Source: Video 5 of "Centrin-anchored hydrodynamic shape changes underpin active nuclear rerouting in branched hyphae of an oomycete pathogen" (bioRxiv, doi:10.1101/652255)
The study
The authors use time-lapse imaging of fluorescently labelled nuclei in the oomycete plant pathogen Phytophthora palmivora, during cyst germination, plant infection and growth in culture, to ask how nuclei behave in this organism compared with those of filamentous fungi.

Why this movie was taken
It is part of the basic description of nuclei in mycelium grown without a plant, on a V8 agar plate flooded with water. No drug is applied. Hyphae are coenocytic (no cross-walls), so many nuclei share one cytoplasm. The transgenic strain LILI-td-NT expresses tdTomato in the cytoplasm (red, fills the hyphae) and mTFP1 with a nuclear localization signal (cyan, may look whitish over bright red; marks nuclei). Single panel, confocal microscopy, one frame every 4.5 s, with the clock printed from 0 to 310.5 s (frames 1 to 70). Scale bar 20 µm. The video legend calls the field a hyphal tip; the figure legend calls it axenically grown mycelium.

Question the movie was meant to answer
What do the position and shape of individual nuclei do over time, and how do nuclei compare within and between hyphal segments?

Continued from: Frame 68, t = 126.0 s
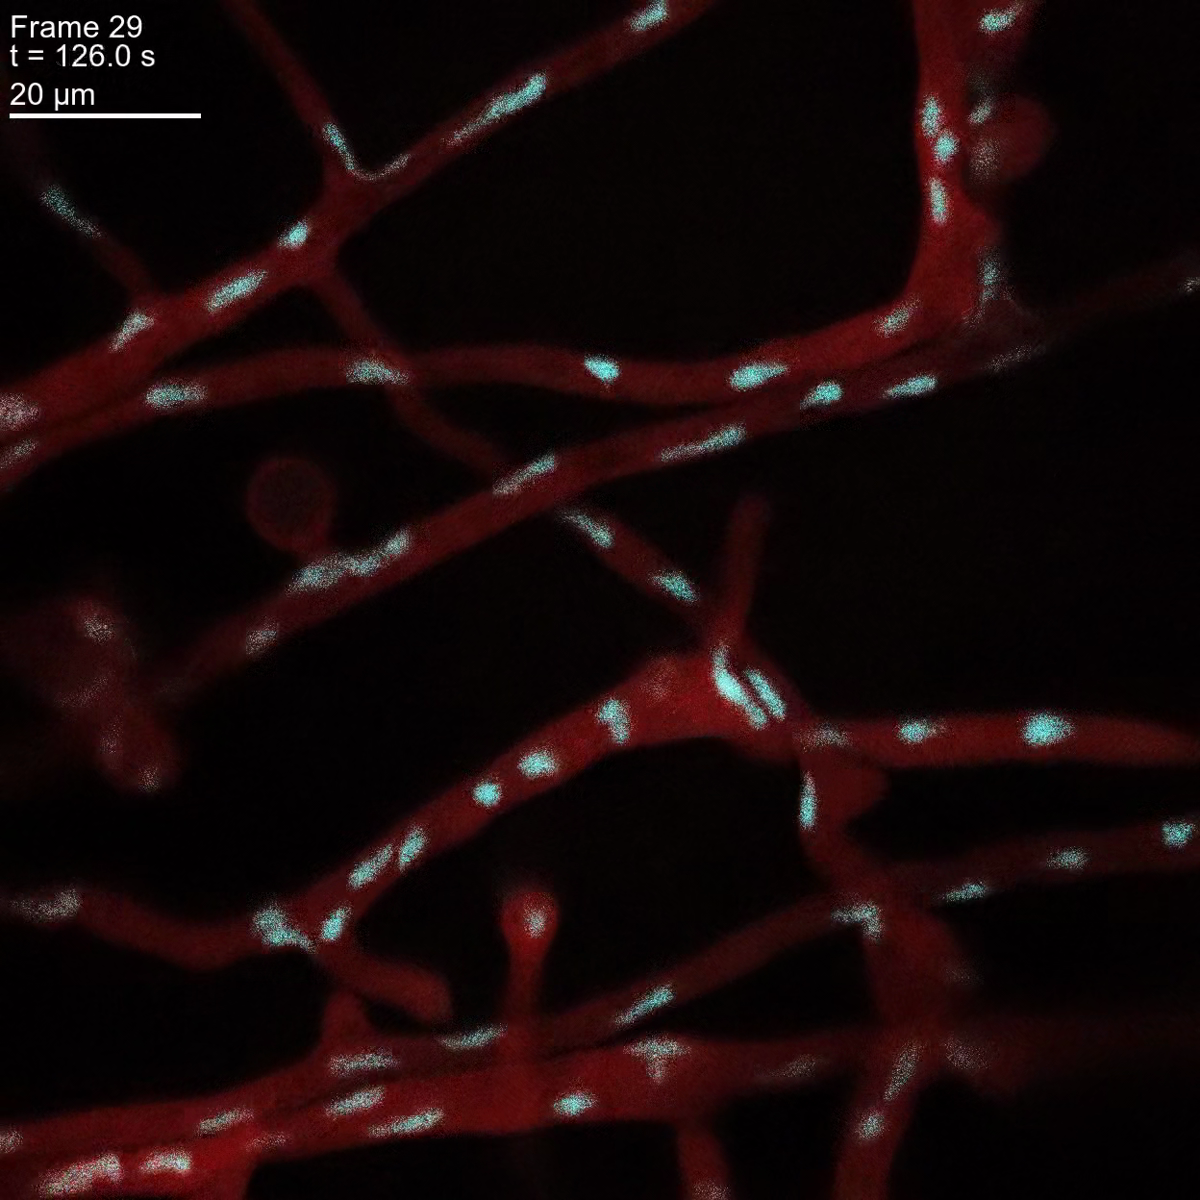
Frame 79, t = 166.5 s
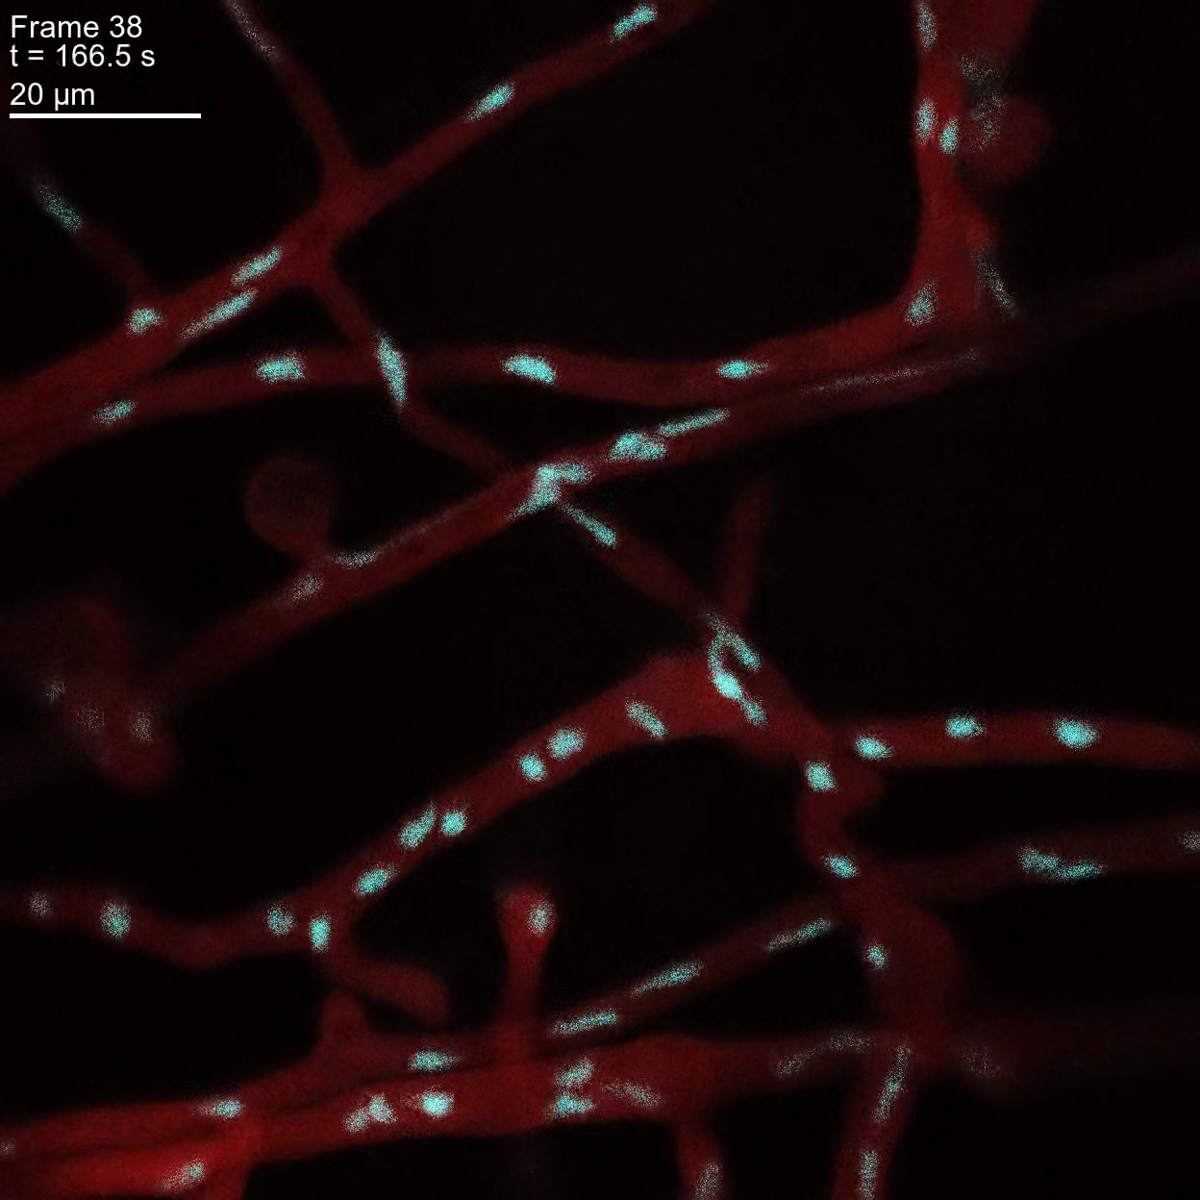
Transport regimes switch within seconds, and queues form where nuclei stall. In the hypha bearing the swelling, the nucleus earlier held along the wall advances about 16 µm at roughly 0.9 µm/s until 144 s, then nearly stops and lengthens again while followers close in, so the same nucleus stalls twice at different places. Ahead, an elongated nucleus that had been trailing the fast compact one becomes a faint thread about 17–20 µm long. Local tethering or wall drag with flow still pushing past would explain this; the curved hypha meanwhile keeps its steady 0.35–0.4 µm/s.

In the crossing hypha, the nucleus resting beside the cluster resumes and travels about 10 µm to the descending neck. The next takes its place, overlying the cluster's upper nucleus so that the two look like one hook, probably in separate tubes. Behind it, another advances about 6 µm, then backs up about 5 µm, a second reversal in this hypha. One more enters from the upper junction after pausing at its mouth. Locally reversing flow or opposing motors could cause such backtracking.

The tdTomato-rich train compresses: its rear nuclei advance 5–6 µm, its front ones just over 3 µm. The nucleus draped round the upper fork slips fully into the main hypha as an 11 µm thread by about 140 s, then shortens to a teardrop within 5–10 s, so even extreme stretching is reversible.

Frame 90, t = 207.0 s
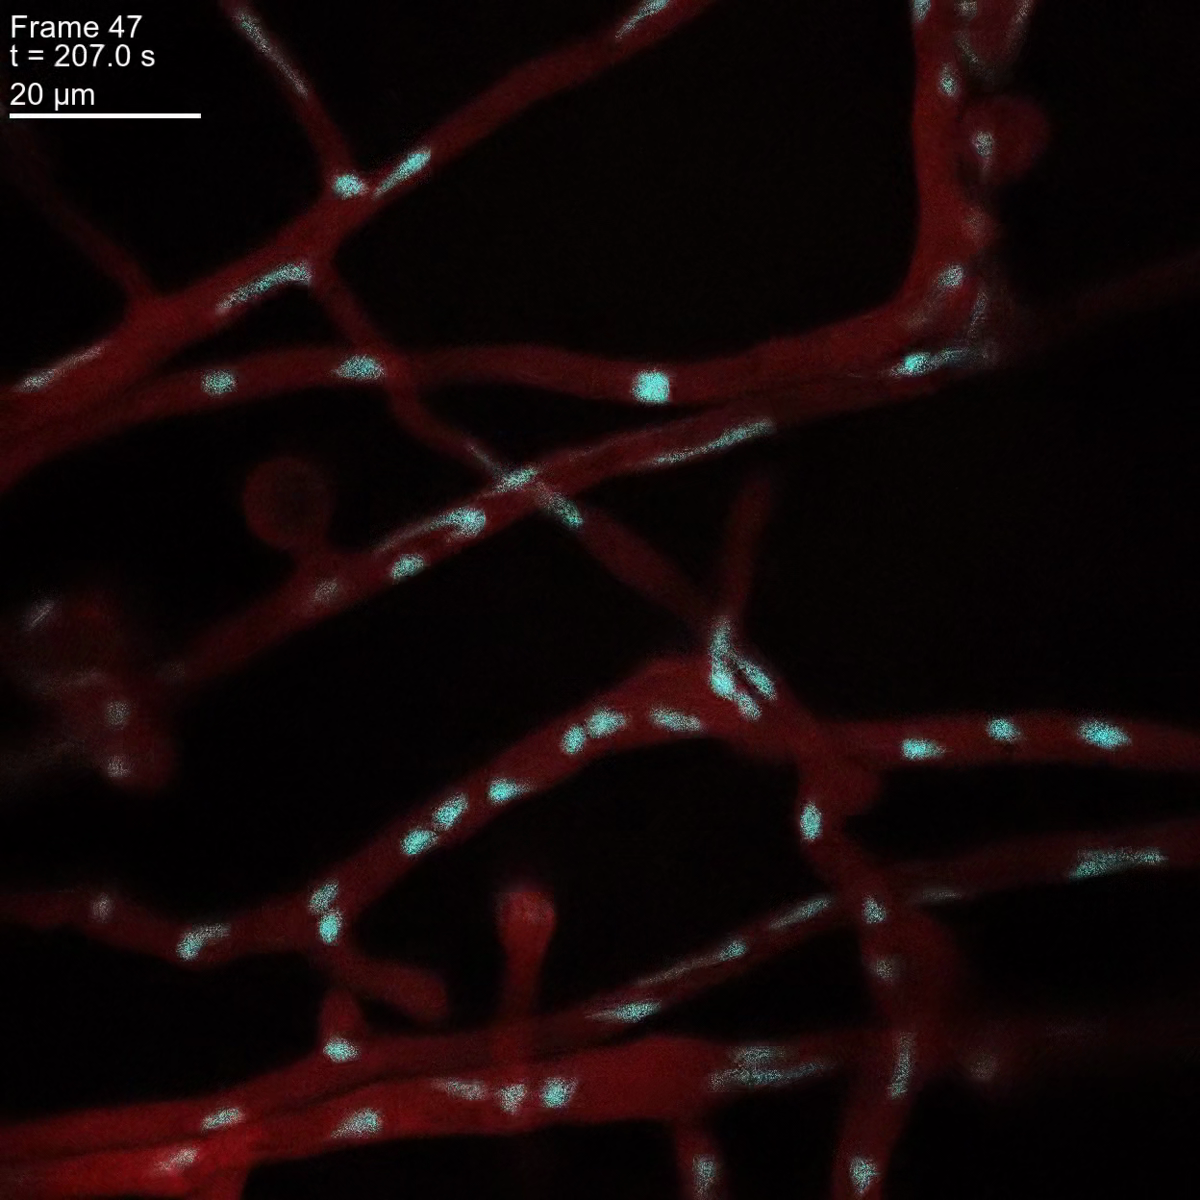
Nuclei now stall and release individually while neighbours stream past. In the hypha bearing the swelling, the queue breaks up and its leading group travels about 30 µm (roughly 0.75 µm/s). A trailing nucleus then lodges from about 185 s a few micrometres beyond where another lengthened earlier, but along the opposite wall, and draws out to about 13 µm. Arrest on either wall favours a tether acting on the individual nucleus, with flow or motors still pulling, over a single obstruction in the tube. In the curved hypha, one nucleus advances about 13 µm and becomes nearly round, so steady transport need not deform it.

In the crossing hypha, the follower covers about 18 µm while the nucleus ahead drifts back 2–3 µm and holds, closing most of their gap. Farther on, the nucleus overlying the cluster creeps forward until about 195 s, then starts to back up.

The central cluster stays anchored, and the train behind keeps compressing: rear nuclei advance 5–6 µm, the front one about 3 µm. The hook loses its arch and resolves into separate, elongated bodies, one in each overlapping tube, and the cluster's own upper nucleus now points into the base of the dim upright branch. In the small stalked knob, the nucleus seen in its head fades after about 195 s, probably by leaving the optical plane.

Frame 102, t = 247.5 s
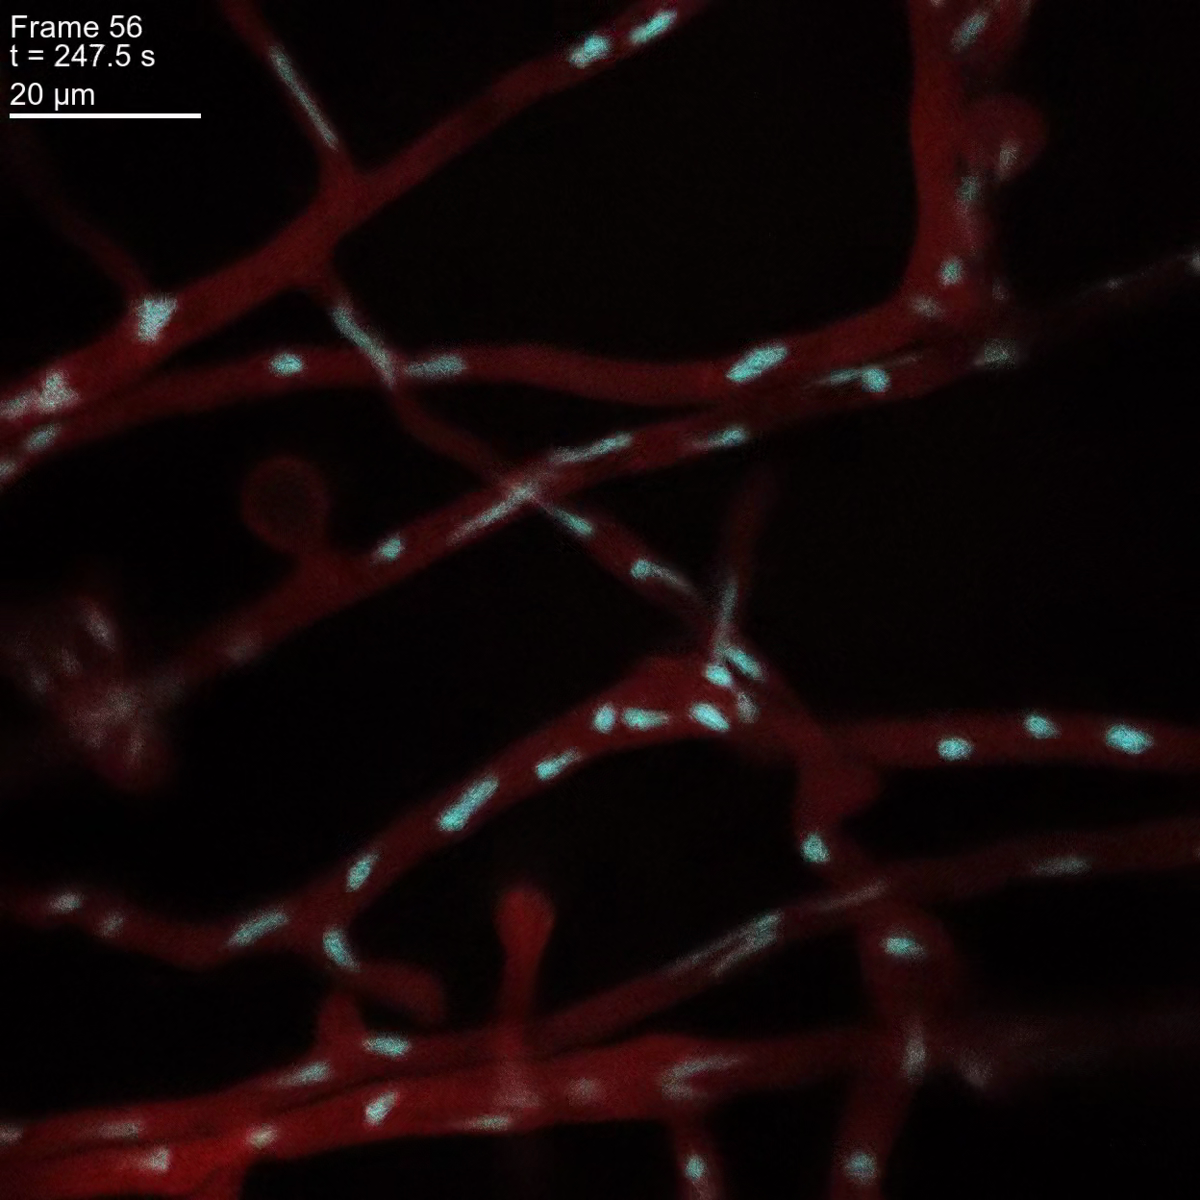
Holding in the hypha bearing the swelling looks intermittent and local to single nuclei. The lengthened nucleus releases between 211.5 and 220.5 s and shortens as it leaves. Three compact nuclei follow at about 0.9–1 µm/s, but the last slows to roughly 0.4–0.5 µm/s and elongates while the one ahead keeps going. Nearer the swelling, another nucleus is held against the wall as a thread more than 10 µm long while a compact one slips past it. Transient tethering would explain this better than permanent narrowing.

Junctions bend nuclei too: one from the main hypha arches around the upper fork, then slides, still drawn out, into the crossing hypha. Farther down, two nuclei in that hypha overlap and separate; one advances about 11 µm and finishes with its thin end leading, which favours pulling from the front, though local flow could also shape it. Beside the cluster, a third nucleus in this hypha reverses, backing up about 5 µm by about 234 s with a thread stretched out behind, then starts forward again. The cluster's own upper nucleus, or one touching it, extends a thread into the dim upright branch.

In the curved hypha, the round nucleus elongates without accelerating (about 0.28 µm/s), so shape does not simply track speed; rotation of a flattened nucleus is possible. The tdTomato-rich train and right-branch nuclei still creep about 3–6 µm.

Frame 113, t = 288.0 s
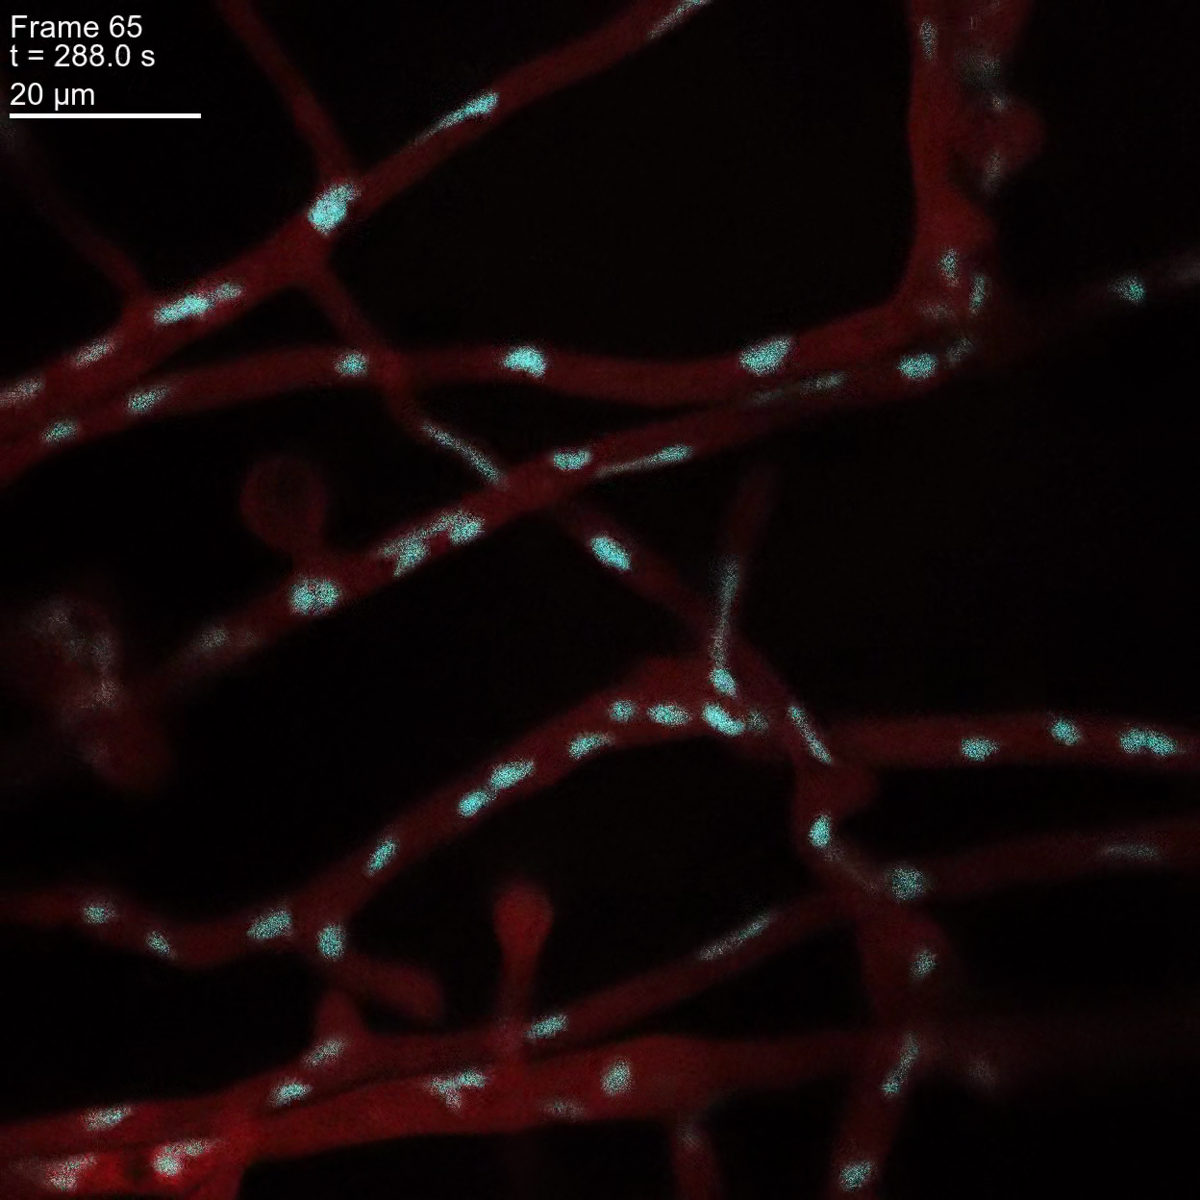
Nuclear transport is now stalling and restarting separately in different hyphae. In the curved hypha, where movement had been steadiest, trailing nuclei advance only 7–9 µm (about 0.2 µm/s) and the leading one barely 1 µm, so the drive is fading or the front nucleus is held.

In the hypha bearing the swelling, one nucleus creeps at about 0.25 µm/s until 265.5 s, then accelerates to about 0.9 µm/s, while a tightly packed convoy arrives behind it and begins to separate. Ahead, a nucleus nearly stops from about 274 s and becomes a teardrop with a trailing tail as its follower closes in, which fits holding at its rear.

At the upper fork, a third nucleus from the side branch wraps round the corner as a thread from about 261 s and is drawn into the main hypha by about 283 s. All three seen to leave that branch wrapped this way and joined the main stream, so this corner deforms nuclei reproducibly, probably because flow or pulling there acts on a nucleus whose rear lags in the narrow branch. Nuclei already in the main hypha, by contrast, have gone either way at the crossing hypha's mouth. Another body becomes triangular at the fork, then more compact.

The tdTomato-rich train creeps 2–4 µm; one apparently long nucleus resolves into two bodies, probably an overlapping pair.

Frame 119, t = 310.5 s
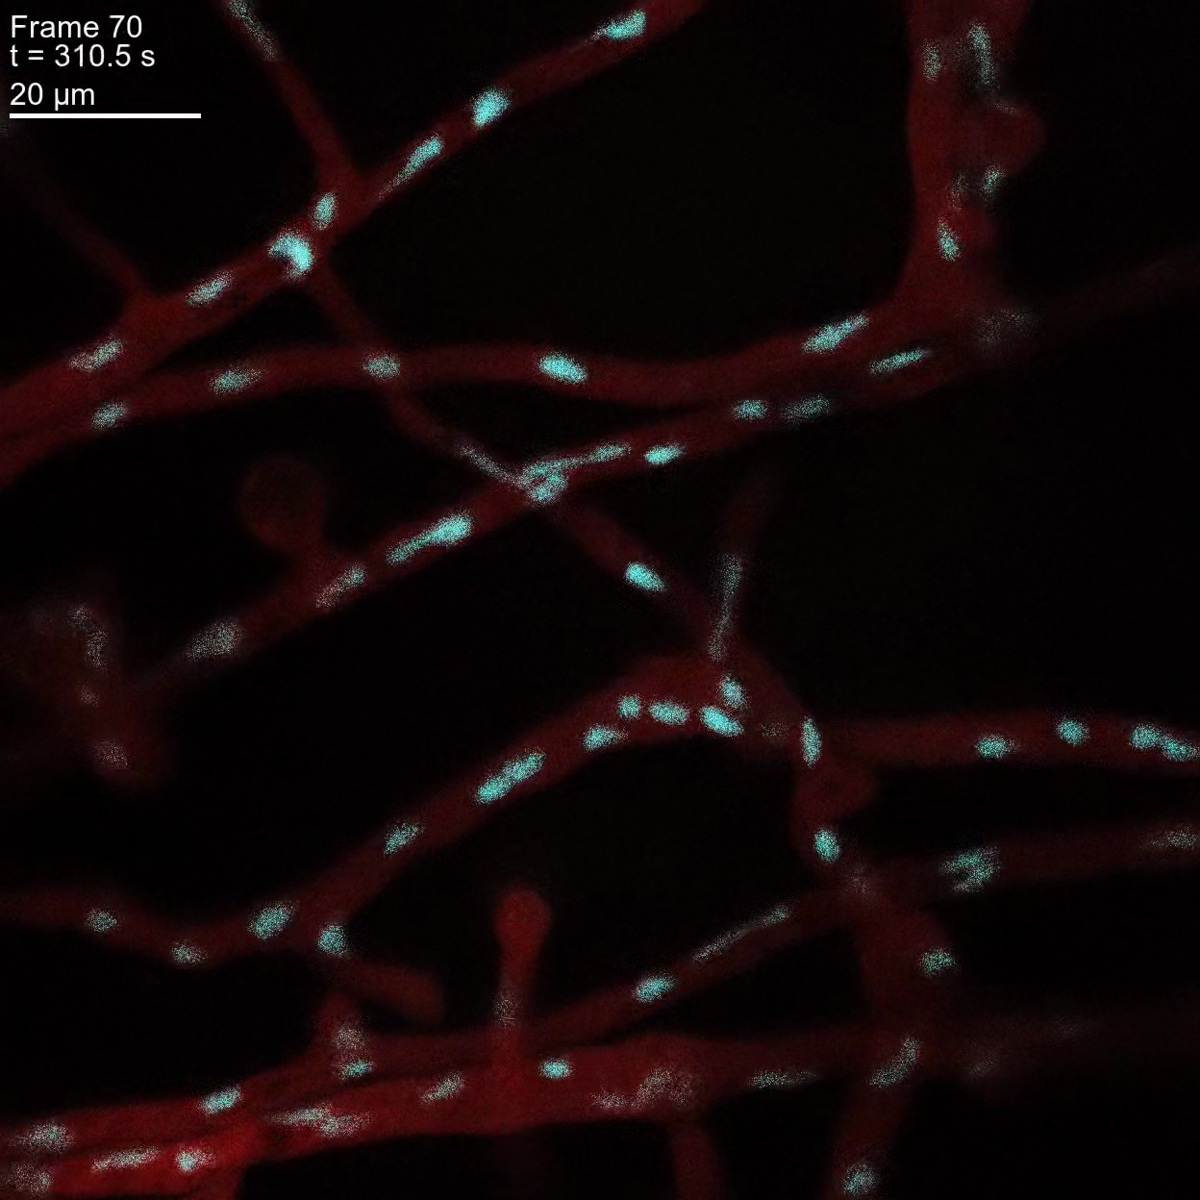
Nuclei end the movie still stalling, deforming and releasing under local control, with segments out of step. In the hypha bearing the swelling, one compact nucleus advances about 20 µm (0.9 µm/s), and the held teardrop breaks free. Behind them, two nuclei reach the crossing side by side, one drawn into a thread about 10 µm long and the other looped and slowing. Local tethering could shape both, though overlap with the crossing hypha's thread may contribute to the loop.

At the upper fork, an apparently single nucleus becomes heart-shaped and resolves into two within 9 s, more likely overlapping nuclei than a division. A follower bends into a crescent at the mouth of the crossing hypha. In the growing branch, the leading body likewise separates into two, the pair that merged in projection early in the movie, so again no division is needed.

Curved-hypha nuclei move unequally (3–9 µm), whereas the tdTomato-rich train creeps only 1–3 µm. The earlier "thread" extending from a nucleus into the upright branch now separates from the compact body, so it was probably a second nucleus. Faint mTFP1 returns to the small knob's stalk, where it was also seen at the start, so a nucleus is probably passing into or through that plane again.

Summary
*Phytophthora palmivora* hyphae move many nuclei through shared cytoplasm, but each segment sets its own pace. Within the first 13.5 s, nuclei in most hyphae are already travelling, mostly one way per hypha. In the hypha bearing the round swelling they reach about 0.9–1.2 µm/s (49.5–126 s). Nuclei in the curved upper hypha hold roughly 0.3–0.4 µm/s, fading to about 0.2 µm/s by 288 s. The tdTomato-rich hypha's train only creeps (about 0.1 µm/s), and its central cluster stays largely anchored. The right-hand apex grows at about 4 µm/min until it reaches the field edge near 126 s, with nuclei following behind.

Individual nuclei depart from this shared drift. They stall along a wall, stretch into teardrops or threads while compact neighbours pass, then release and become compact again (94–126, 144–175, 185–220, 274–310.5 s). Three nuclei in the crossing hypha even back up 5–11 µm (about 60–90, 148–190 and 195–234 s). Bulk flow probably carries much of the traffic, while drag, tethers or motors locally retard or redirect nuclei. No flow or cytoskeletal marker separates these. I saw no convincing nuclear division; bodies that resolve into two look like overlapping pairs.

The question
The movie answers the descriptive question clearly, but the cause only partly. Nuclei hold neither position nor shape: compact, elongated, bent and thread-like forms interconvert within seconds. The threads draped round the upper fork (27 and 126 s), each shortening after release, and the crescent at 310.5 s show this best. Within a segment, nuclei share a general direction and regime, yet neighbours differ several-fold in speed, overtake one another and occasionally reverse. Between segments, the contrast is stronger: at 126 s fast, steady and creeping hyphae coexist, out of step to the end. Stretching often goes with being held, but shape does not simply track speed. Overlapping hyphae and nuclei in one optical plane make some threads and crossings uncertain.

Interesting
1. A growing branch may be populated late. The dim upright branch beside the central cluster extends about 5 µm by 126 s with no visible nucleus, and a cluster nucleus points into its base only from about 198 s. Branch outgrowth might not need a resident nucleus. Confidence is moderate, as focus or tilt could mislead; z-stacks of many new branches would test it.

2. Nuclei behind the growing apex are not simply drawn along with it. From 126 to 247.5 s the leading pair advances about 4 µm/min, similar to the earlier tip growth, but the two nuclei behind it make about 6 µm/min and close up. Confidence is fairly high for the rates, though the apex had left the field by then. Tracking tracer particles and nuclei while changing turgor or disrupting actin or microtubules would separate flow from transport.

3. All three nuclei leaving the side branch wrap round the upper fork as threads before joining the main stream, and three nuclei in the crossing hypha reverse against their neighbours. A flow shared by the whole tube does not easily explain reversal, so pulling on single nuclei is likely. In the fungus *Podospora anserina*, depolymerizing microtubules stops nuclear migration and abolishes stretching (PMC13556228), but that concerns fertilization hyphae. The events are fairly certain, the cause is not; microtubule and tracer markers with localized laser cutting would test it.

